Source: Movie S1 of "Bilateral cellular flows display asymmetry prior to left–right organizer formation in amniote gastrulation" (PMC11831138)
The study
The authors culture chick embryos on a stretched vitelline membrane, film them from the prestreak stage to about stage HH3, and measure cell movement with particle image velocimetry (PIV), a method borrowed from fluid mechanics. They compare untreated embryos with embryos in which cell division is blocked.

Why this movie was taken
It is the basic description of an embryo with normal cell division (control sample 1). Four synchronized panels show the same embryo. Top left: brightfield. Top right: Flowtrace, showing the paths of cells labelled by electroporation with a fluorescent (Lissamine) oligo, in orange. Bottom left: PIV speed, blue (0) to dark red (2 µm/min), with white velocity arrows. Bottom right: vorticity (local rotation), red clockwise, white none, blue counterclockwise, with black velocity arrows. PIV signal outside the embryonic disc is noise. One larger black arrow in each bottom panel is not explained. Clock in hours:minutes, 00:00 to 10:00; zero is the start of cell movement. PIV compares images 3 min apart. No scale bar.

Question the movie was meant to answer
How do cells move across the embryo over these 10 hours, and how do speed and rotation compare between its left and right sides?

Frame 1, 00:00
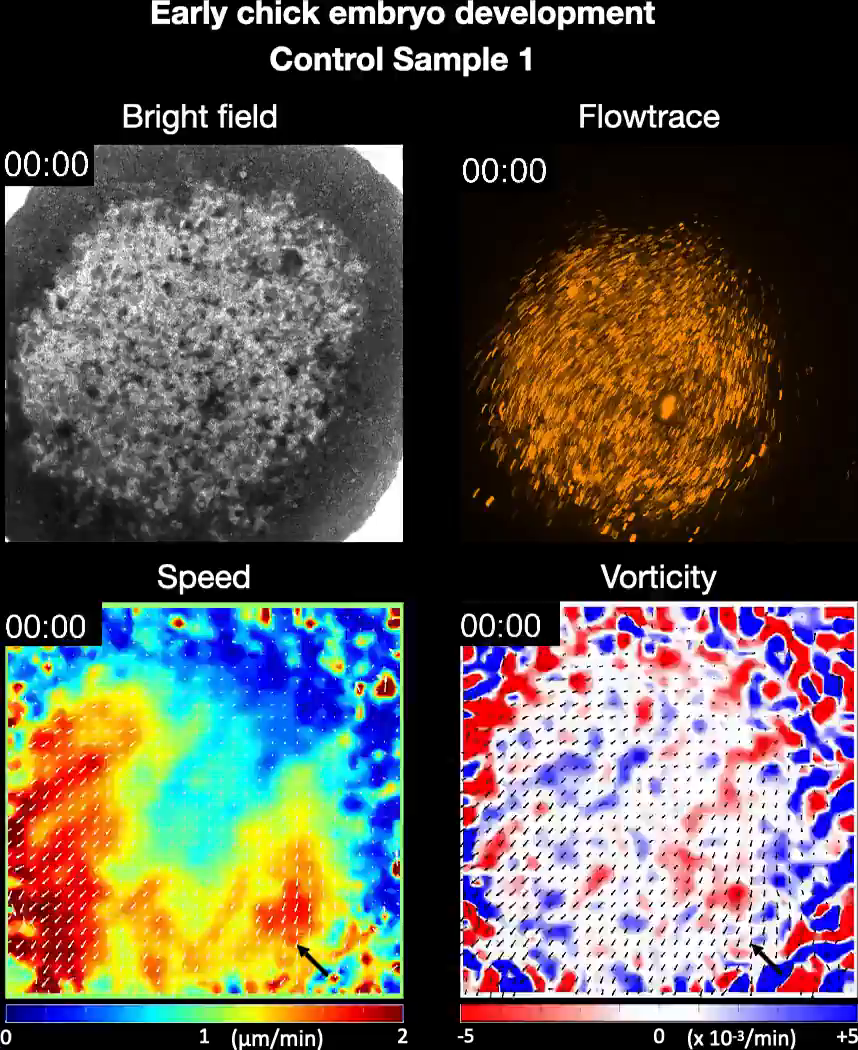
The chick embryo at this stage is a flat disc. Its central area pellucida contains the epiblast, an epithelial sheet that will form the whole body, with hypoblast assembling beneath it; around it lies the yolk-rich, opaque area opaca, whose rim crawls on the vitelline membrane and keeps the disc under tension. In other chick work, a posterior crescent of epiblast contracts and its cells intercalate, drawing in tissue from both flanks as two counter-rotating "polonaise" flows that converge at the midline and build the primitive streak. Cell division is thought to help by letting cells rearrange, keeping the epithelium fluid. This untreated embryo gives the baseline against which division-blocked embryos are compared.

The embryo is still prestreak: the area pellucida is mottled, probably by clumps of yolky cells and hypoblast, with no axial thickening. Its epiblast is already moving, since labelled cells leave short, largely parallel tracks, but the movement is uneven. Cells near one margin approach 2 µm/min, a smaller fast patch lies near the unexplained arrow, and the opposite margin is nearly still. Rotation is weak and scattered, so paired vortices have not formed. The shared motion is not a rigid drift of the whole disc: the anterior area opaca stays nearly still while the posterior rim of the faster side slides outward with the epiblast, so the sheet is spreading unevenly, perhaps under the pull of its rim. This asymmetry is not yet evidence of a left–right difference in the polonaise flow.

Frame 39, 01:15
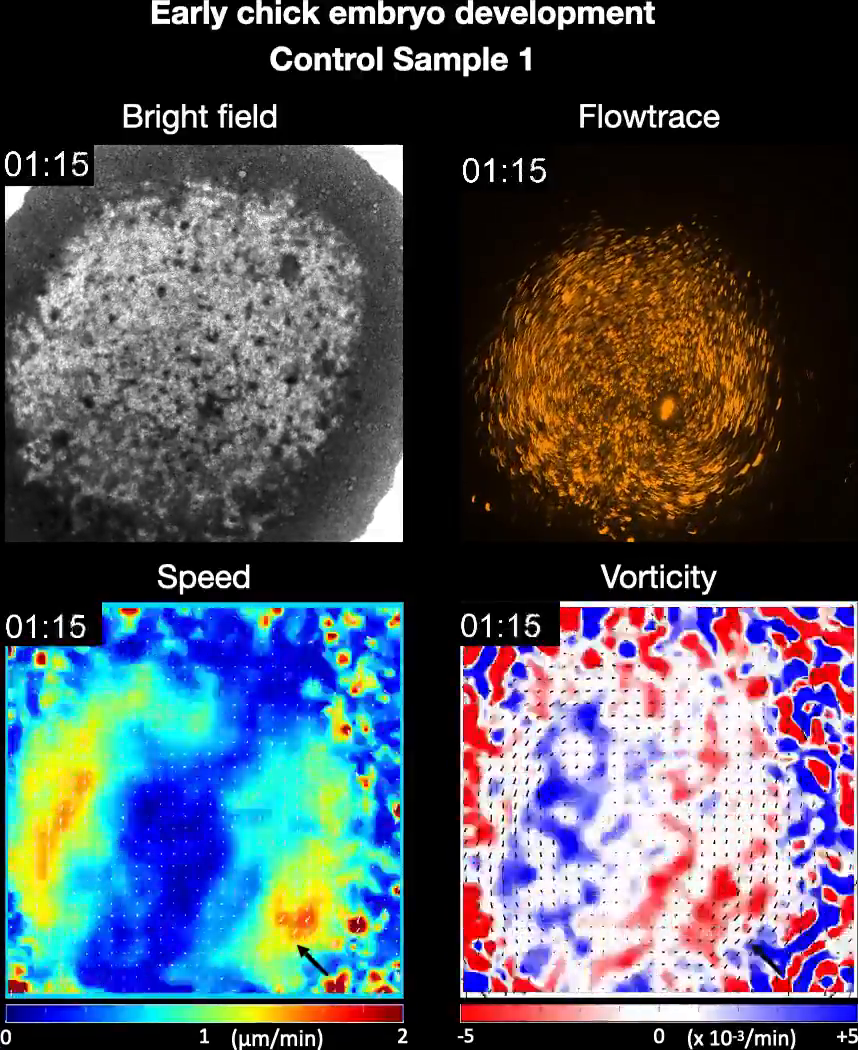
The epiblast has changed from one shared, sheet-wide movement to two marginal streams with a quiet centre, probably the start of the polonaise flow. Central cells slow to well below 0.5 µm/min, while both flanks still move at about 1–1.5 µm/min toward the same end of the disc, presumably posterior. Labelled cells now leave arcs that follow the margin, especially near the arrow. Shear against the slow centre gives broad counterclockwise rotation inside one flank and clockwise rotation inside the other. A clear return flow up the middle is still missing, so these are not yet complete vortices.

The early shared movement fades gradually from the centre outward while the anterior area opaca stays still and the posterior rim on the side away from the arrow keeps sliding outward, so it looks more like a spreading of the sheet that the middle stops following than a drift of the whole disc. The fast patch by the arrow persists through this drop, suggesting that tissue there is being actively pulled, probably by contracting and intercalating posterior cells. The opposite stream is longer, so the sides are only roughly matched. No streak is visible; the finer mottling may reflect hypoblast spreading.

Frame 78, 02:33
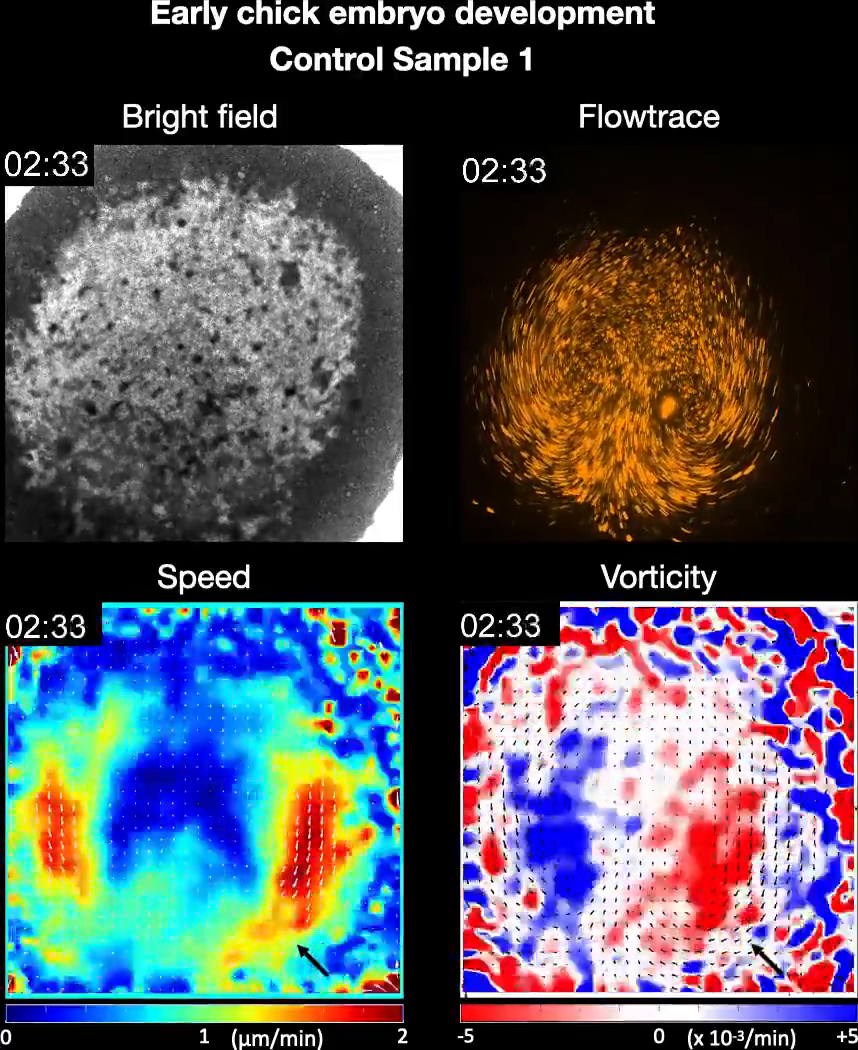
The epiblast now circulates as two counter-rotating whorls, the polonaise pattern, because a return path has opened between the flank streams. Both flanks speed up, from about 1–1.5 to 1.7–2 µm/min at their fastest. From about 01:54, a tongue of moving tissue (roughly 0.7 µm/min) extends from the posterior midline into the quiet centre, leaving slow legs on either side that probably mark the vortex cores. Labelled cells trace arcs that turn inward posteriorly and fan out toward the centre; even at the top of the rotation scale tissue turns only about 0.15° per minute, so each whorl is built from the short arcs of many cells. The patchy rotation merges into one counterclockwise and one clockwise domain.

Posterior contraction and intercalation probably draw in the flanks, and the converging sheet extends forward along the midline, though individual cell rearrangements are not resolved here. The faster flank switches between 02:06, 02:18 and 02:33, so no lasting left–right bias is evident. Peak speed now lies along the flank beside the arrow's patch, weakening my earlier suggestion of a special local pull there. No streak is visible yet: circulation precedes it.

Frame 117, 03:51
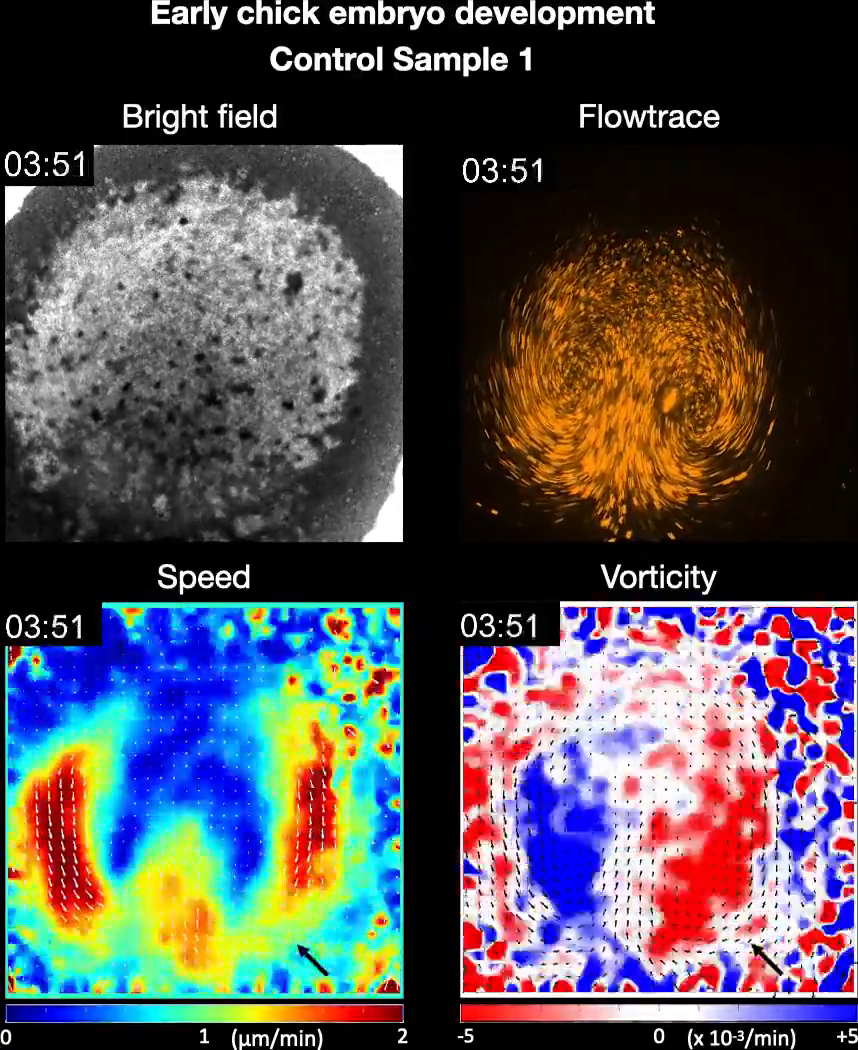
The epiblast has strengthened its return flow, so the circulation now has three strong streams. The midline stream rises from about 0.7 to 1.3–1.5 µm/min by 03:24 and then holds, as expected if tissue converging posteriorly is extended forward along the axis. The flanks reach about 2 µm/min. Shear between these opposing streams turns each patchy rotation domain into a broad, near-saturated one, and the arcs of many labelled cells outline two whorls around slow cores.

The lead passes back and forth between the flanks every few minutes. The arrow-side flank is faster for most of the time until about 03:09, and briefly again at 03:18 and 03:36; the other is faster at 03:21–03:24, and from 03:42 to 03:51 it carries the larger saturated stream. This alternation suggests fluctuating pull or resistance rather than fixed handedness. The posterior centre looks darker in brightfield, possibly from early thickening or a denser lower layer, but no distinct streak is visible.

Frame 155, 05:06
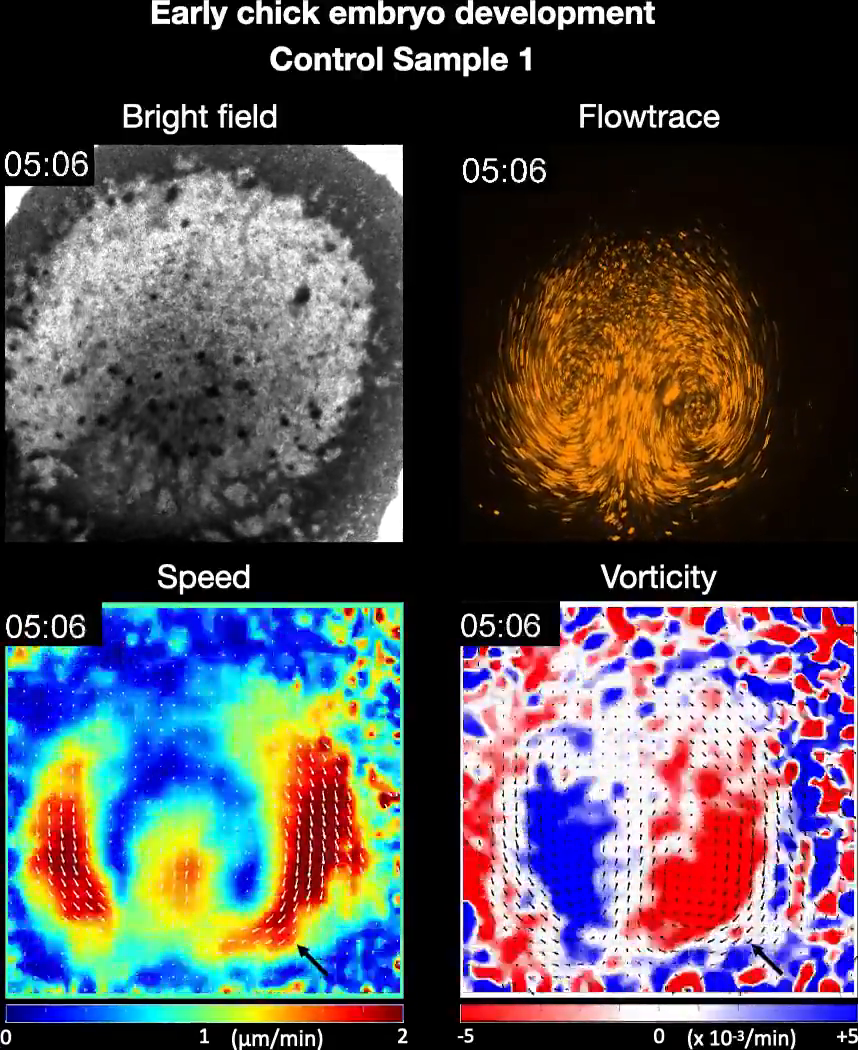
The epiblast keeps its paired circulation, but the arrow-side flank now leads for about an hour. From 04:03 this stream widens at about 2 µm/min, and by 04:18–04:42 its fast zone bends around the posterior margin toward the midline, where the arrow points. The other flank nearly matches it at 04:54, then falls behind again by 05:06. The arrow-side clockwise domain has become broader and more solid than its partner, so this weakens my earlier reading of simple alternation. Uneven contraction, or less resistance from surrounding tissue, could produce the bias. Whole-disc turning is unlikely to: the area opaca rotates at less than about 0.1 µm/min around the margin, far below the difference between the flanks.

The midline stream pulses: it nears 1.7 µm/min at 04:03, then varies around 1.2–1.5. Its fastest part has moved forward from the posterior margin, as expected if tissue fed in by both flanks is extending axially. The posterior-central area looks darker and reaches farther forward. It may be epiblast thickening toward a streak, but the hypoblast is also denser posteriorly and joins up from posterior to anterior in other chick work (PMC7511600), and no sharp streak is visible.

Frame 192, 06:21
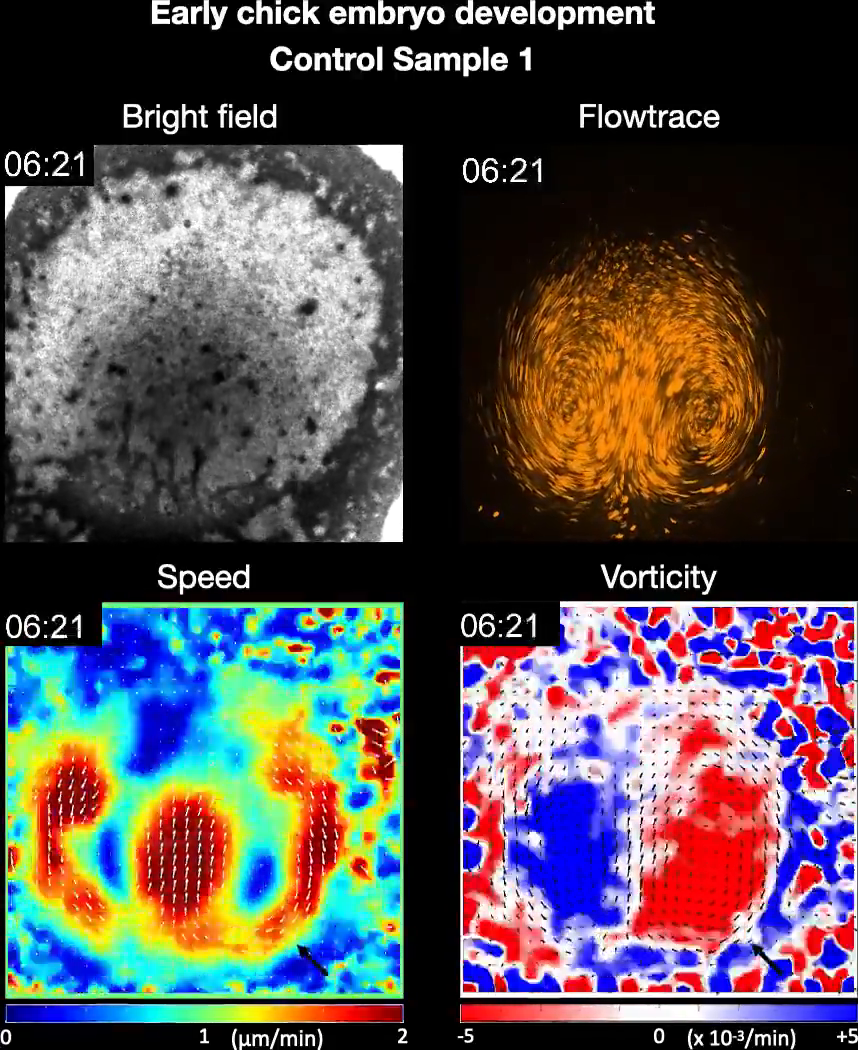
The epiblast now drives tissue forward along the midline as fast as its flanks carry it backward. From about 1.4 µm/min, the midline stream rises in pulses (peaks at 05:30, 05:57 and 06:21) until a broad oval reaches the 2 µm/min scale limit. This fits sustained convergence and axial extension of tissue fed in by both flanks, which meet in a nearly continuous posterior arc.

The arrow-side flank narrows and widens from minute to minute (narrow at 05:27, wide at 05:42), with no consistent relation to the midline pulses. The area opaca does not shift in step with those pulses either, so they are more likely fluctuations in contraction or resistance within the area pellucida than movements of the disc. The hour-long arrow-side lead in speed does not persist: the flanks roughly match at 05:18–05:30, and the other leads at 05:57. Yet the clockwise domain mostly stays broader, so some asymmetry in rotation remains.

The dark posterior-central wedge spreads forward, with dark strands at its base. It could be thickening epiblast, including an early streak, or lower-layer tissue spreading forward; thickness is not measured.

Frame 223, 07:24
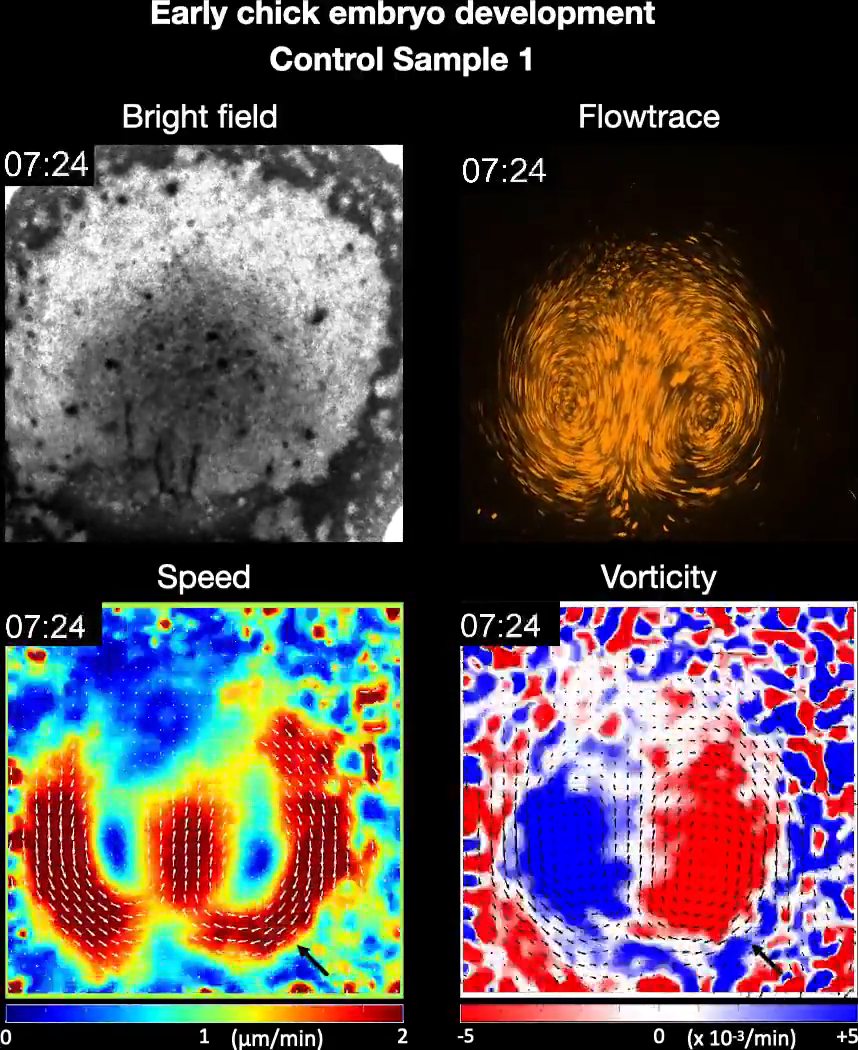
The epiblast now runs its circulation close to its strongest so far, with the flanks again well matched. The flank opposite the arrow, patchy at 06:21, fills in and by 07:03 feeds a broad stream at about 2 µm/min around the posterior margin, while the arrow-side posterior arc briefly fades. By 07:24 both flanks reach the scale limit, which hides any difference above it. The side that leads has switched again, and the counterclockwise domain has grown toward its partner's size, so the earlier rotational asymmetry has narrowed without disappearing.

All three streams are fast at 06:30 and 07:12. Whole-disc drift would boost one direction at the other's expense, and the area opaca shifts by only a few tenths of a µm/min, so stronger posterior contraction and intercalation probably drive these peaks.

The centres of the labelled-cell whorls barely move, so over tens of minutes tissue passes through a nearly fixed flow pattern. The dark wedge becomes more triangular and its basal strands align with the axis, consistent with tissue converging on the posterior midline.

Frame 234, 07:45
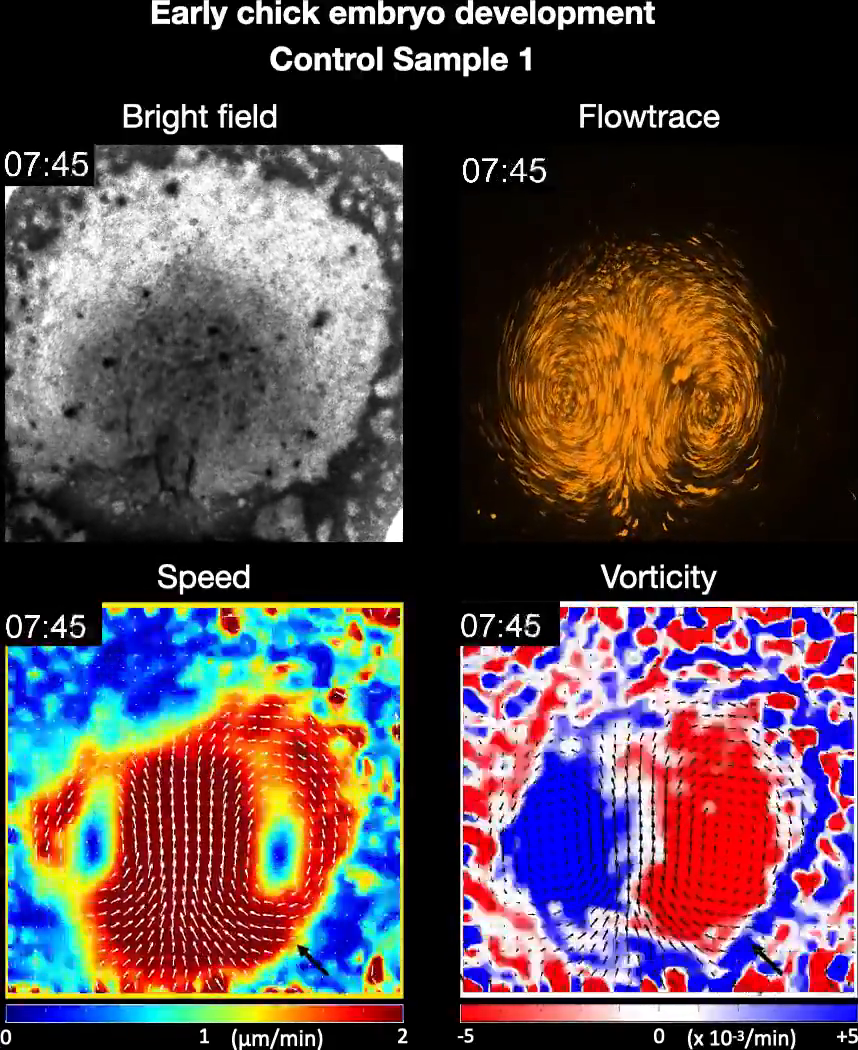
The epiblast switches within minutes from flank-dominated flow to a broad forward surge. Both flanks are still fast at 07:30. From 07:33 the midline and posterior tissue move forward together above 2 µm/min while the flanks weaken, the arrow side first, and the surge keeps widening to 07:45. Brightfield texture in the midline nearly doubles its speed, so the saturated scale probably hides a rise to about 3 µm/min.

The midline gains about what the flanks lose and the still points move outward, as if a forward motion were added to the existing circulation. This is not a shift of the whole disc: the area opaca around it moves only a few tenths of a µm/min, with no overall forward shift, and the anterior epiblast stays slow. The middle and posterior area pellucida therefore slides forward inside a nearly still frame, drawing the posterior margin at the midline with it and compressing toward the anterior. A pulse of convergence, or a brief loss of backward pull from the posterior rim, could do this. The rotation domains also extend by 07:42–07:45, which a uniform shift alone would not cause.

Forward-moving tissue now curves around the anterior side into the arrow-side flank, nearly closing that loop, while the opposite flank shrinks, and the clockwise domain is broader again. The dark wedge barely changes, as expected from only some tens of micrometres of extra travel.

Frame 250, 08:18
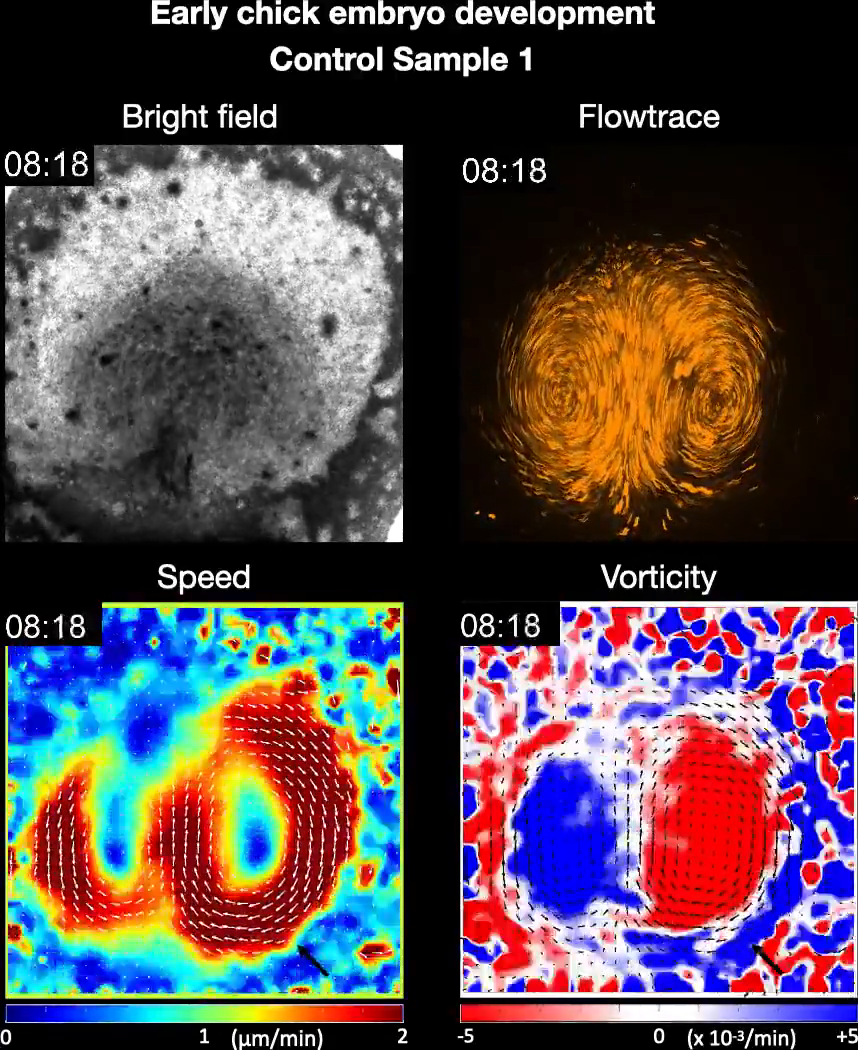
The epiblast's broad forward surge lasts only about 15 minutes, and the circulation returns to three distinct streams before becoming lopsided again. By 07:51 both flanks have recovered, and by 08:00 they feed the midline almost equally around the posterior margin. The surrounding area opaca stays nearly still through surge and recovery, so the reversal happened within the area pellucida. So quick a change suggests a transient pull, or a resistance that gave way and returned, rather than a lasting change in cell rearrangement.

From 08:06 the arrow-side stream lengthens, and by 08:18 it nearly closes a ring at about 2 µm/min. The opposite flank stays fast, but its posterior link drops to roughly 1.4–1.6 µm/min, and the clockwise domain is the broader and smoother one. The area opaca does turn slightly clockwise, but only at roughly 0.1–0.2 µm/min around the margin, too little to produce this difference by itself. Uneven contraction or resistance is more likely, perhaps with easier passage around the anterior arrow side.

The labelled-cell whorls barely change. The basal dark strands merge into a more compact midline patch, probably early streak tissue gathering, though no groove is visible.

